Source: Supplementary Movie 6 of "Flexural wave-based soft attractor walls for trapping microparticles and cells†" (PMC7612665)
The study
The authors build an acoustofluidic chip in which a piezoelectric transducer sets a standard 1 mm thick microscope glass slide vibrating in bending (flexural) waves beneath a soft PDMS microchannel. They use simulations and experiments to study how the acoustic radiation and streaming forces act on polystyrene particles and on swimming cells in the channel.

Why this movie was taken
It belongs to the part on how living, motile cells interact with the soft channel walls. The cells are wild-type Chlamydomonas reinhardtii (strain CC-125), a unicellular green alga that swims by itself. No stain or marker is described; the image is greyscale, from an inverted microscope. It is a single close-up view, with the PDMS boundary labelled "Sidewall". Ultrasound is at 164 kHz with a driving voltage of 80 Vpp, the highest voltage reported for the algae. The movie opens with a title card and is labelled "Real time"; no clock is printed. Scale bar 25 µm. The channel width is not stated for this movie.

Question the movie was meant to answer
How do algal cells next to the soft sidewall behave under ultrasound at this high driving voltage?

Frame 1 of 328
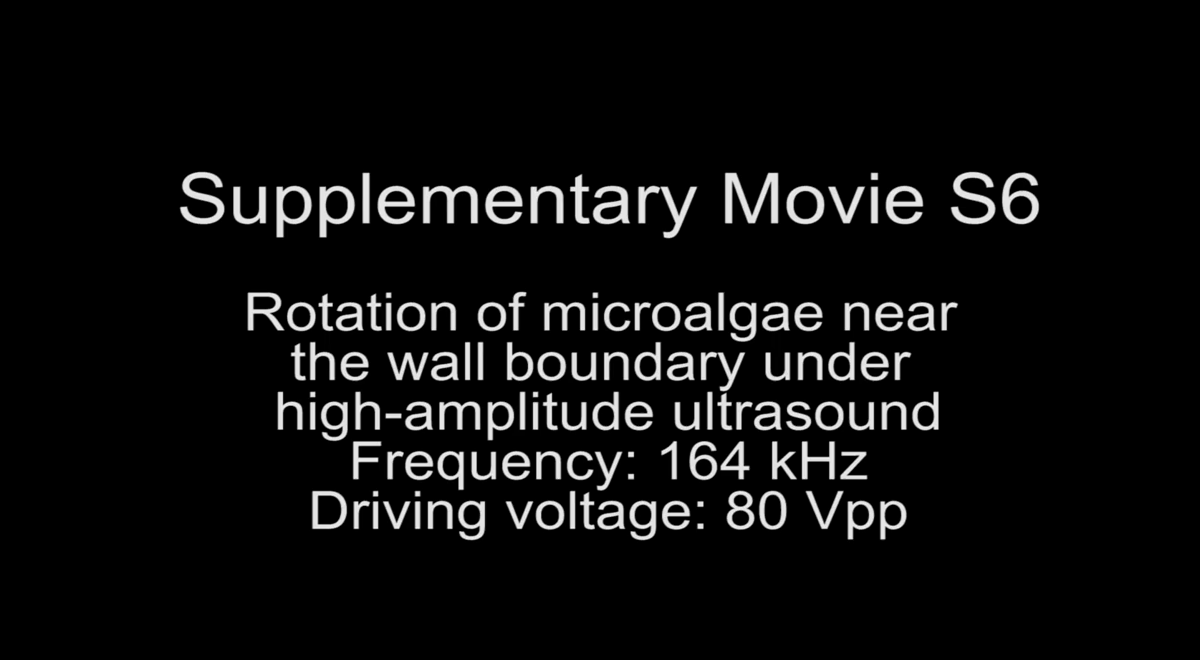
Chlamydomonas reinhardtii is a single-celled green alga, about 10 µm across, with a stiff glycoprotein wall, one large cup-shaped chloroplast and two anterior flagella roughly as long as the cell body. From other work, dynein motors bend the flagella in a breaststroke at around 50 beats per second, pulling the cell forward at about 100 µm/s while it rolls slowly about its long axis. At a surface, wild-type cells usually touch with their flagella, turn and swim off.

Here that behaviour meets a second set of forces. The flexing glass drives sound through fluid and soft PDMS; at 164 kHz the wavelength in water is about 9 mm, far larger than a cell, so pressure gradients and streaming set up near the boundary probably matter most. Radiation force could hold a cell at the sidewall, while streaming shear could exert a torque and spin it. A trapped cell that keeps beating could also turn itself, so the test is to separate passive spinning from flagellar steering.

No cell is visible yet: this frame is a title card, which announces rotation near the wall at 80 Vpp. That is the authors' claim, and the cells' starting state, including whether they are swimming, remains unknown.

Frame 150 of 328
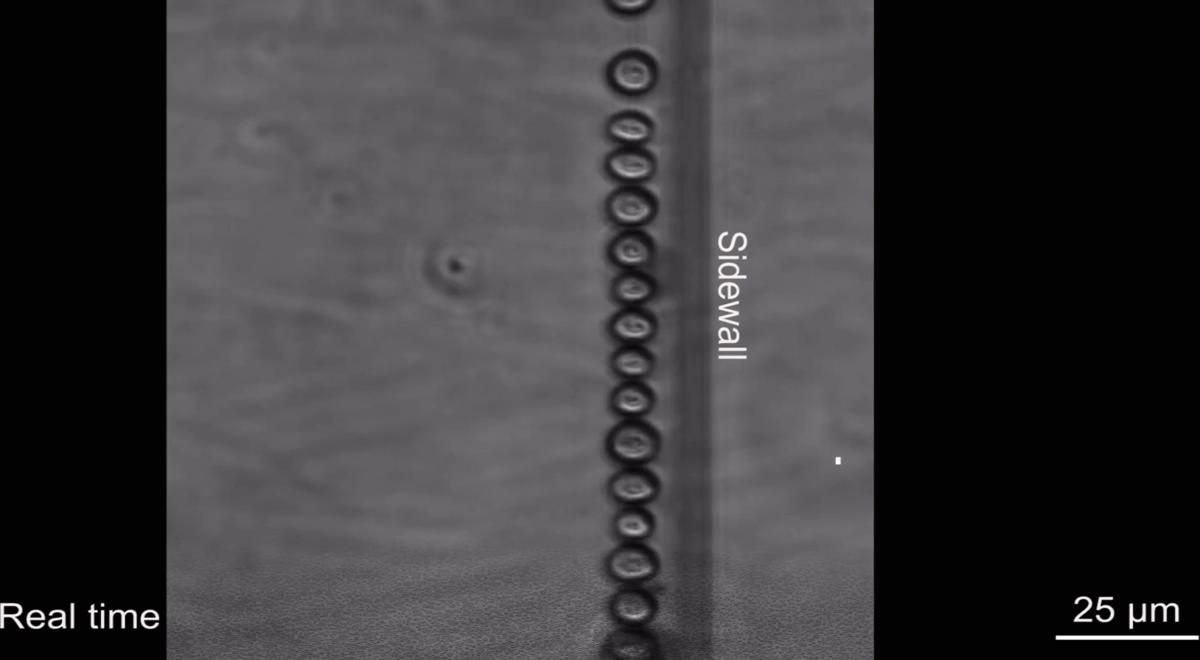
The algae are gathered in a line beside the soft wall, where ultrasound is probably overpowering their swimming. About sixteen cells sit in near-contact single file parallel to the boundary, while the open channel holds only one faint, out-of-focus body. Freely swimming wild-type cells would be expected to scatter off a wall, so such an ordered row points to a narrow trap, although its assembly was not seen.

The row stands a few micrometres off the visible wall edge, so the cells are not simply pressed against the PDMS. Radiation force, perhaps balanced by near-wall streaming, could hold them there, and sound scattered between neighbours may help close the gaps.

The cells are roughly 7–9 µm across with intact outlines, and many have their longer axis pointing toward the wall. That shared orientation suggests a common torque or tight packing. Flagella are not resolved, and this single view cannot show whether the cells are rotating or still beating.

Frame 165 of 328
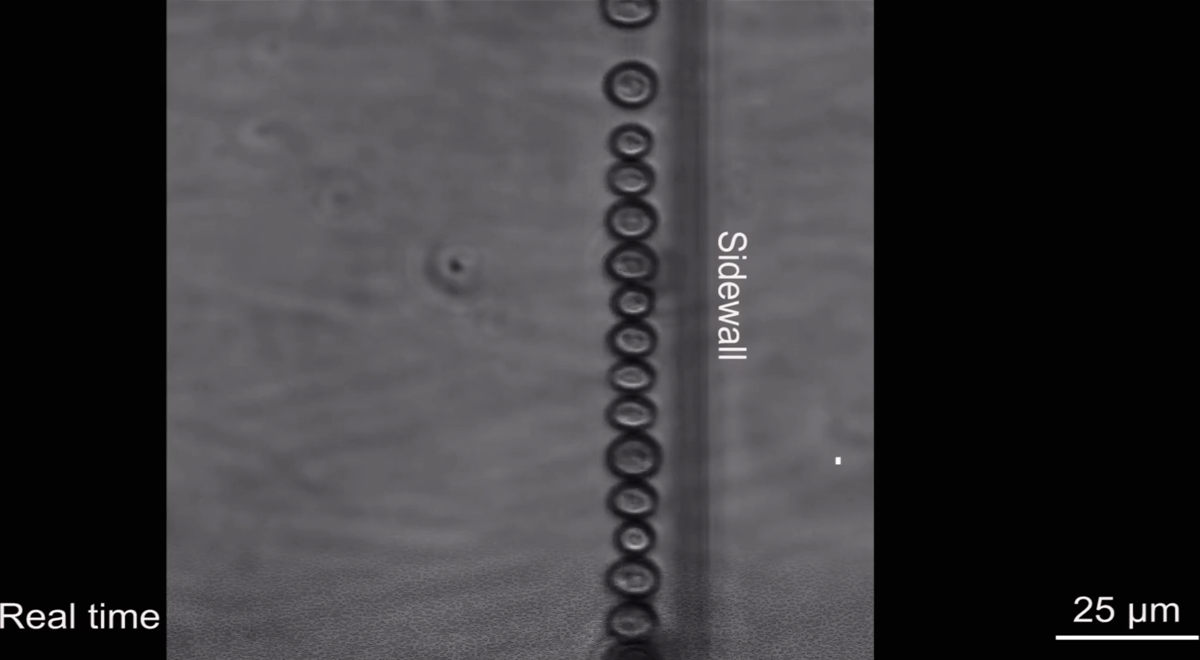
The trapped algae appear to be turning in place while the row is carried along the wall. Individual outlines switch between rounder and more elongated, and their internal texture is rearranged within a few frames, while their distance from the PDMS hardly changes. The width toward the wall varies most, which fits an elongated cell tumbling about an axis parallel to the wall. Near-wall streaming shear would produce this torque, and it may explain the shared orientation noted earlier. Active flagellar turning is not excluded, but so many cells behaving alike favours an external drive. Sampling is too sparse for a rotation rate or direction.

The file keeps its order and shifts about 2–3 µm along the wall, mostly near the end of the interval. The trap is therefore stiff across the channel but loose along it. The faint body in open fluid stays put, so whole-field drift is unlikely; slow streaming or a gentle force gradient along the row could move it. No cell swims out of the line.

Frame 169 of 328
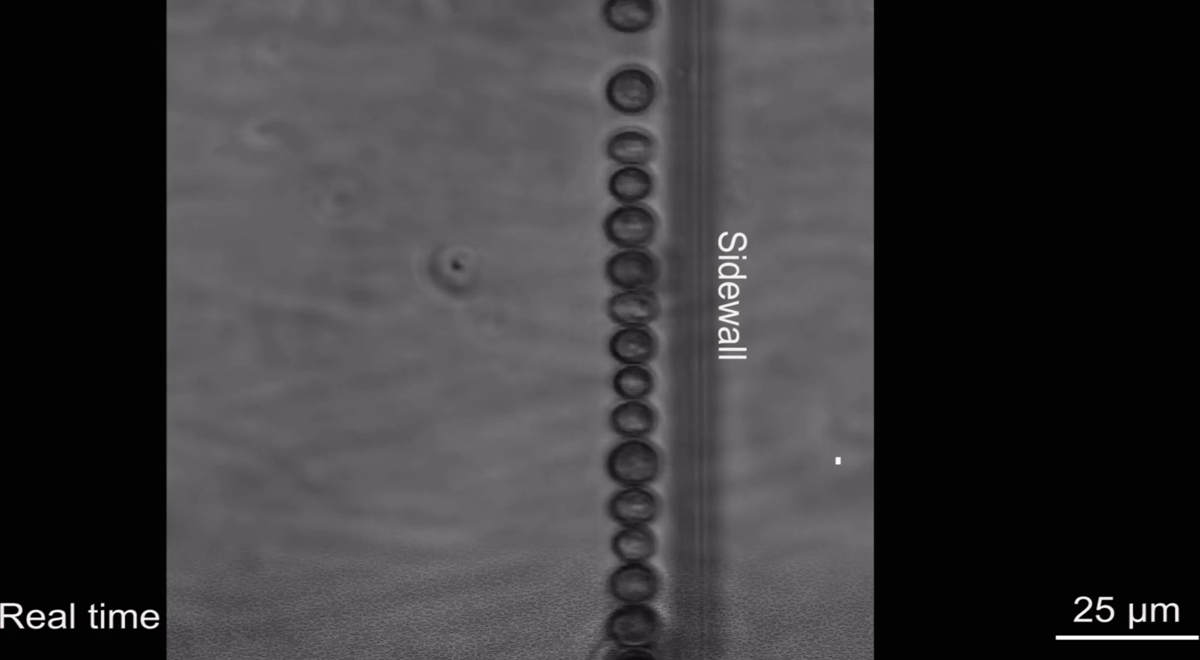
The trapped algae keep tumbling, each at its own phase, which points to a torque acting on every cell separately. The small cell beneath the gap in the row goes from narrow to elongated, back to narrow and then elongated again within four frames, while other cells change at different moments. Their size along the row hardly varies, strengthening the case for an axis parallel to the wall. In other work, swimming cells roll about their long axis, which would barely alter this outline, so wall-driven streaming is the likelier cause, although flagella remain unresolved. Successive views may alias the rotation, so rate and direction stay open.

The earlier shared orientation now looks like a common tumbling plane rather than fixed alignment.

The whole file slides about 1 µm farther along the wall with order and spacing kept, while the body in open fluid stays put. The cells' darker interiors probably reflect a focus change, since the wall's appearance shifts too, not a physiological response.

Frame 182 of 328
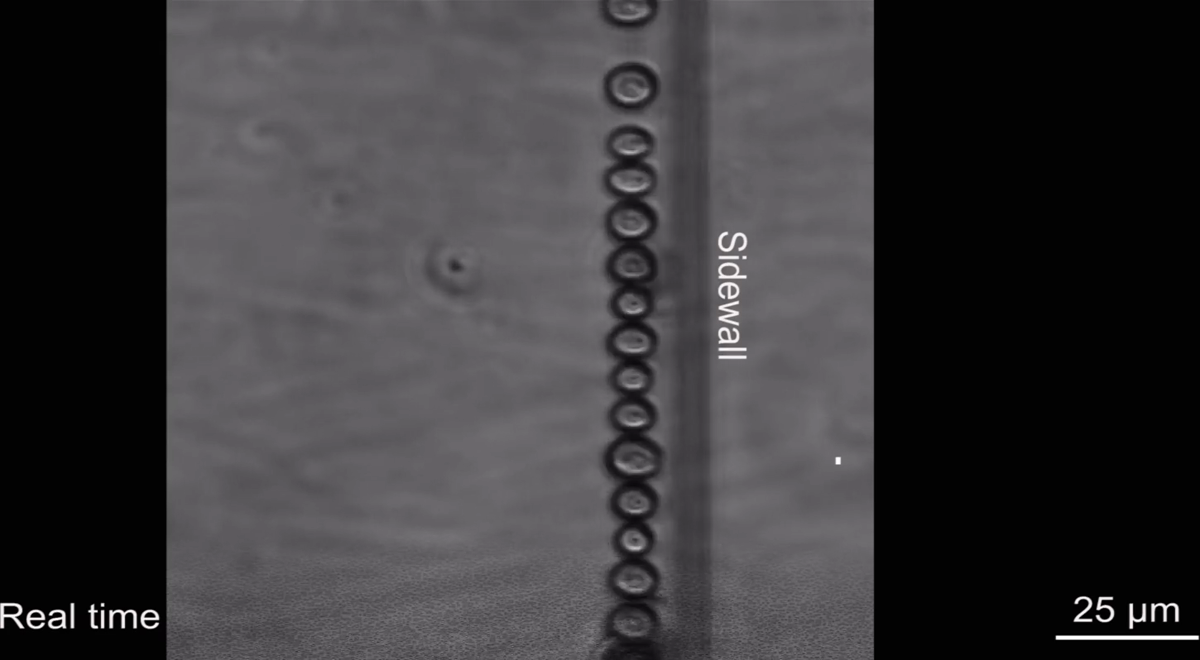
The trapped algae keep tumbling one by one, and the trap across the channel does not loosen. The sixth complete cell below the gap goes from elongated to narrow, back to elongated and then narrow again, while a small neighbour two cells further on changes at other moments. Yet order and spacing hold, so each cell turns without pushing the others out of line. This favours a steady local torque, probably near-wall streaming shear, over escape swimming, though flagella remain unresolved.

Along the wall the hold is reversible. All the cells move together about 0.7 µm one way, then just over 1 µm back, and the return coincides with a focus change that brightens their interiors and alters the wall's appearance.

The faint body in open fluid gains a wider halo through this refocusing, so it lies in the sample, probably stuck to the glass. Its centre stays put while the row comes and goes, which makes stage movement an unlikely cause; a weak, changeable force or flow along the wall is likelier.

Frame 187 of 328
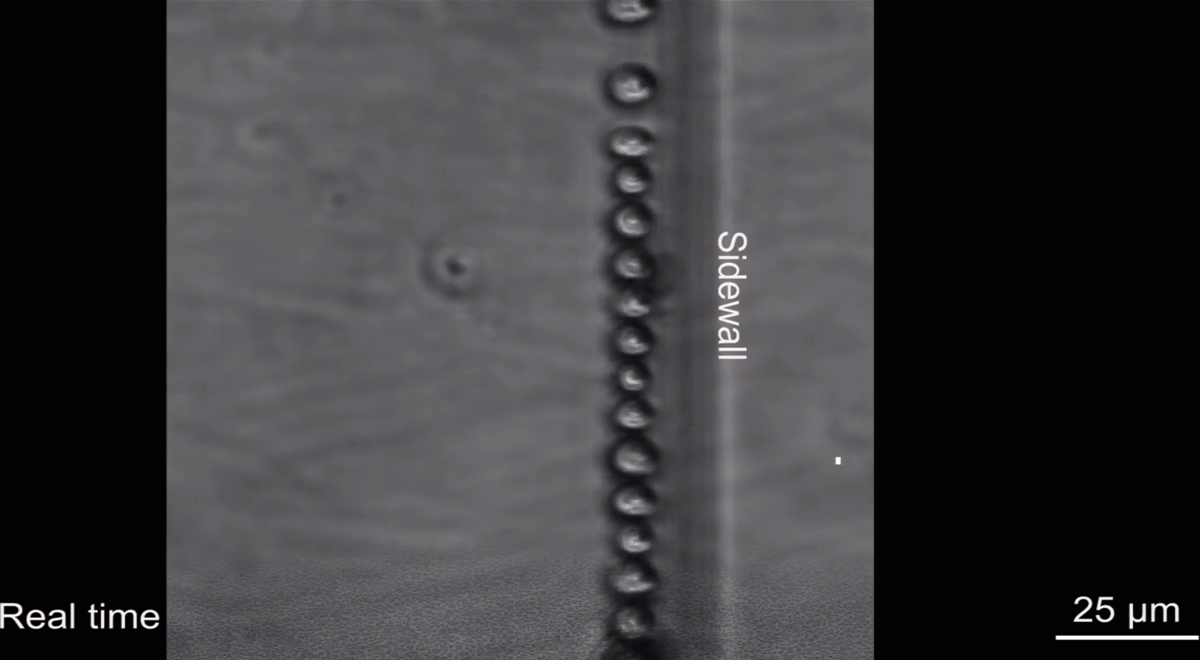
The trapped algae keep tumbling in place, and the row now stays still along the wall. The second cell below the gap is elongated toward the wall, turns narrow, lengthens again over the next two frames and ends narrow, while its neighbour nearer the gap narrows once, a frame earlier. Turning therefore continues without any sliding, so it does not depend on the row being carried along, which again fits a local streaming torque on each cell. The spacing of narrow views cannot give a rate, because whole turns may pass between frames.

All the interiors brighten and the outlines blur together as a bright edge appears at the wall. This is refocusing, not a cell response, and it weakens the earlier link between focus changes and row shifts. A patch between the row and the wall darkens at the same time, probably something at another depth rather than an arriving cell. No cell leaves the line.

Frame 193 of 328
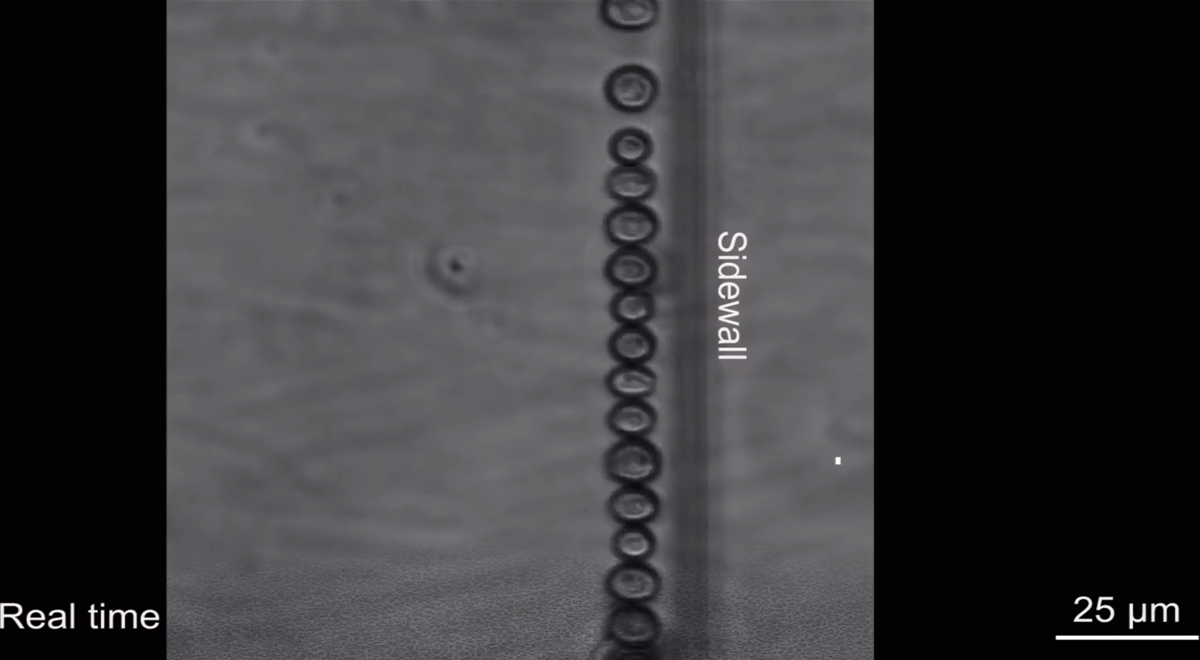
The trapped algae keep tumbling independently, and sharper focus now makes that clearer. In the last frame step, the first and sixth cells below the gap go from elongated toward the wall to narrow, while the seventh does the opposite. Refocusing should affect neighbours alike, so these opposite changes are real reorientation. Each cell's size along the row changes little, so the turning axis still appears to lie parallel to the wall. This again suits local streaming shear, although without visible flagella an active contribution cannot be excluded.

The cells have crisp, unbroken outlines and internal structure, probably chloroplast and pyrenoid, with no obvious rupture at this voltage; whether they remain alive and motile cannot be judged. Order and distance from the wall hold, and no cell escapes. The row lies up to 0.5 µm farther along the wall, too small a shift to separate from the refocusing. The dark patch beside the row fades as the cells sharpen, supporting something at another depth rather than an arriving cell.

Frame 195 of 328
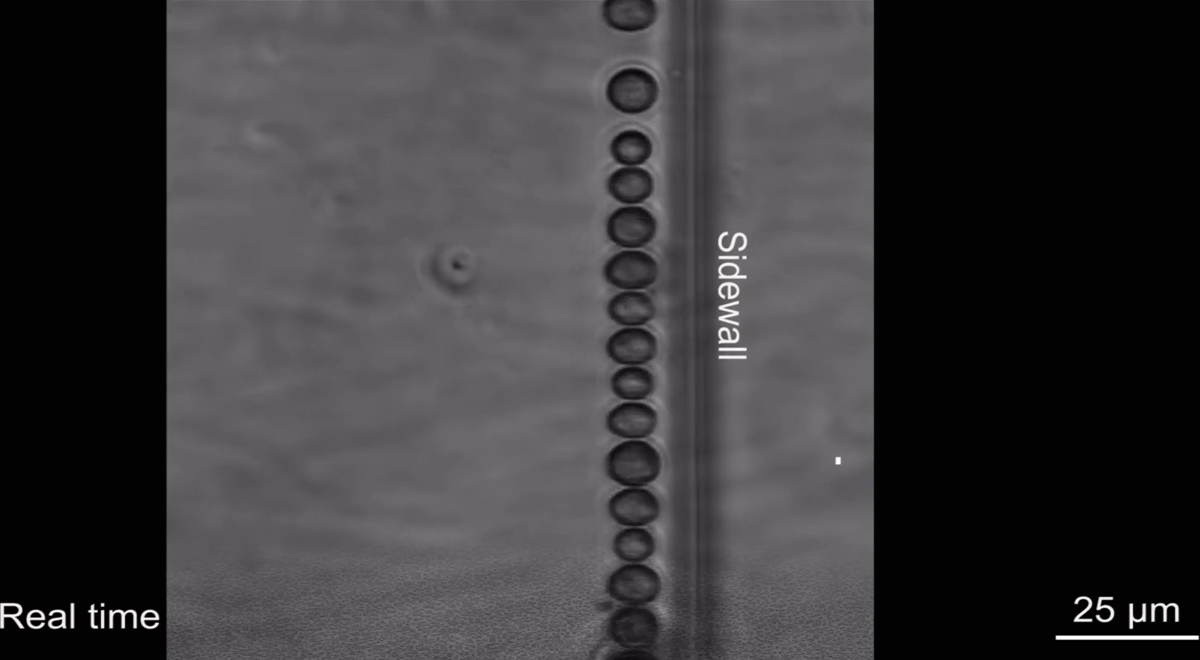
The trapped algae keep tumbling, and neighbours remain out of step. The first cell below the gap goes from narrow to elongated toward the wall and back to narrow over two frames, while the seventh goes from elongated to narrow and stays so. Beside it, the sixth lengthens as the seventh narrows, so a shared focus change cannot explain both.

The turning axis probably runs along the row itself, since each cell's length in that direction barely changes. Cells turning like beads on a common rod could spin at different phases without jamming, which may explain how a nearly touching file keeps its order. Streaming shear beside the wall could supply that torque, though flagella remain unresolved.

The interiors darken and fine bright gaps appear between cells as focus shifts; their centres keep their spacing, so neither pigment change nor separation is implied. The row's position is essentially unchanged, and no cell escapes.

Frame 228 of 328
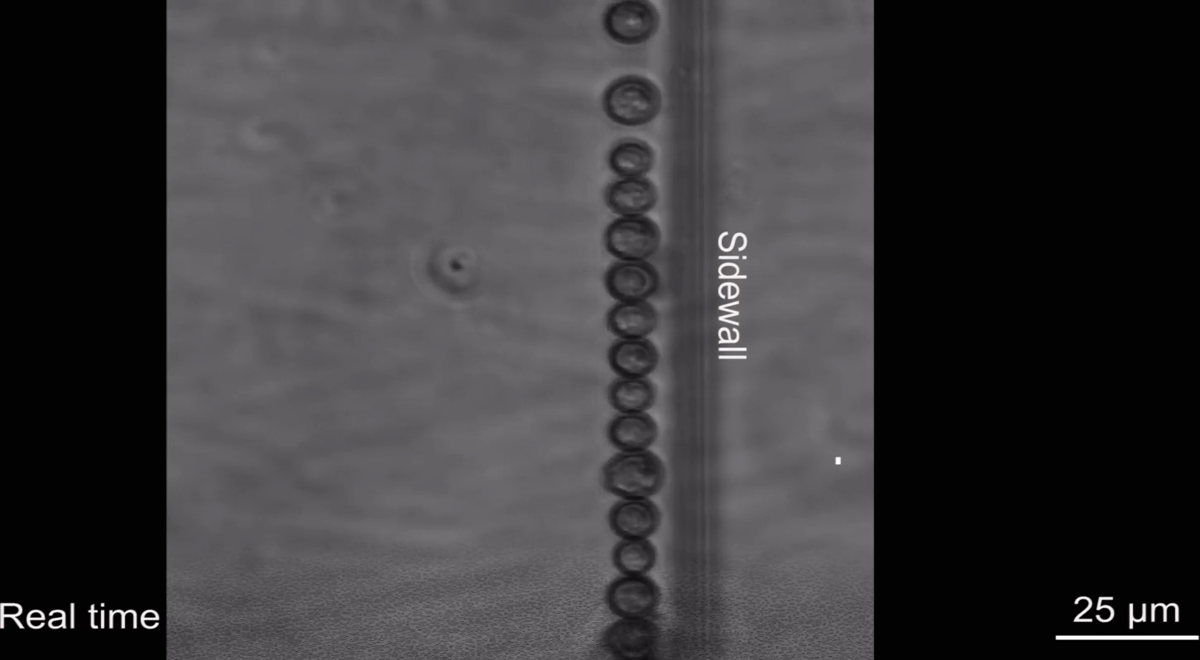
The trapped algae keep tumbling while the row slides along the wall again, so its position is held only across the channel. Early in the interval, the first cell below the gap lengthens toward the wall as the fifth and eighth narrow; by the next view the first is narrow and the eighth elongated again. Neighbours therefore still turn out of phase, as expected if streaming shear drives each cell separately.

The row is nearly still at first, then shifts about 2 µm away from the gap, keeping its order, spacing and wall distance. It creeps about 0.7 µm before the main refocus and carries on afterwards, while the faint body in open fluid and a small mark on the wall stay level. The cells are therefore moving past the PDMS, probably in slow streaming or a weak force gradient, and not with the stage.

As focus changes, bright, uneven interiors appear, probably chloroplast and pyrenoid seen at another depth. The largest cell's outline switches between lumpy and compact from one frame to the next once focus has settled, which fits an irregular cell turning over and not swelling or wall damage. No cell escapes, so any remaining flagellar thrust is evidently not enough to break the trap.

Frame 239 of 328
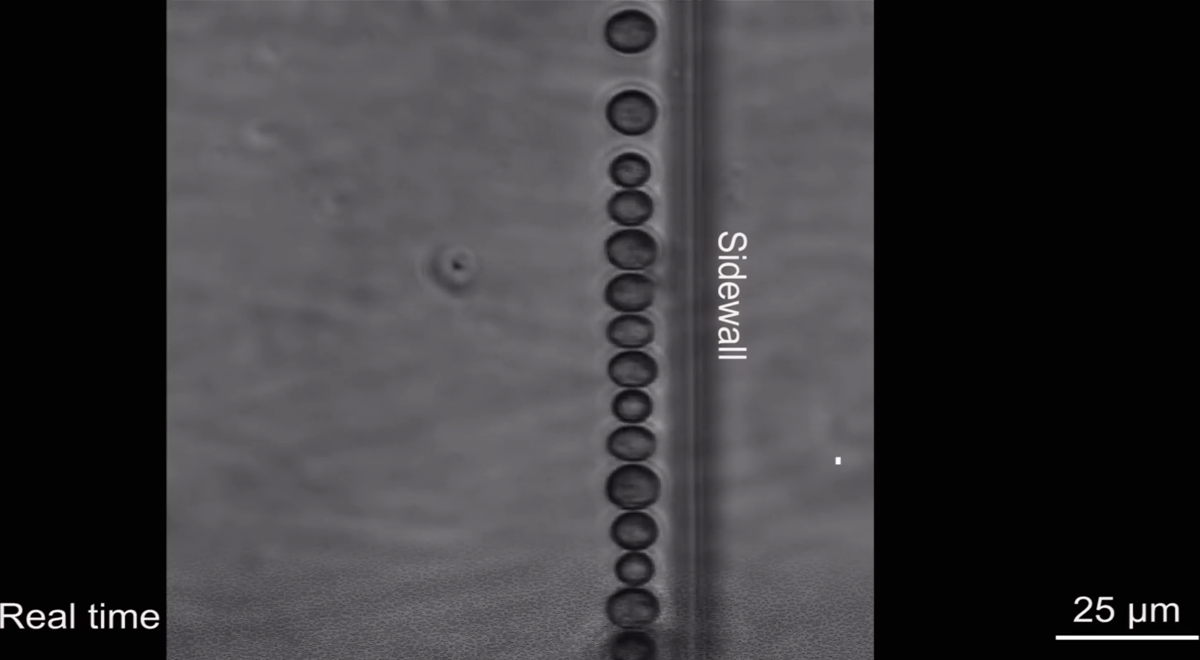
The trapped algae keep tumbling out of step, now with a regular beat, while the row slides along the wall. At nearly constant focus the first cell below the gap is narrow at every third frame, and the third and eighth regain the same internal pattern only about every six. Different intervals mean the cells turn at different speeds, even if faster whole turns are missed between frames. The third and eighth lengthen twice per pattern cycle, as an elongated body turning end over end should. Such steadiness suits a constant local torque, probably streaming shear, better than irregular flagellar steering.

The whole file, including the cells beyond the gap, moves about 2 µm in the same direction as before, keeping its order and spacing. Nearly all of this happens before interiors darken and outlines sharpen in the final step. A faint mark on the wall stays level as the cells pass, so they are moving relative to the PDMS, probably carried by slow streaming or a weak force gradient, while the trap still fixes their distance from it. No cell escapes, and flagella remain unresolved.

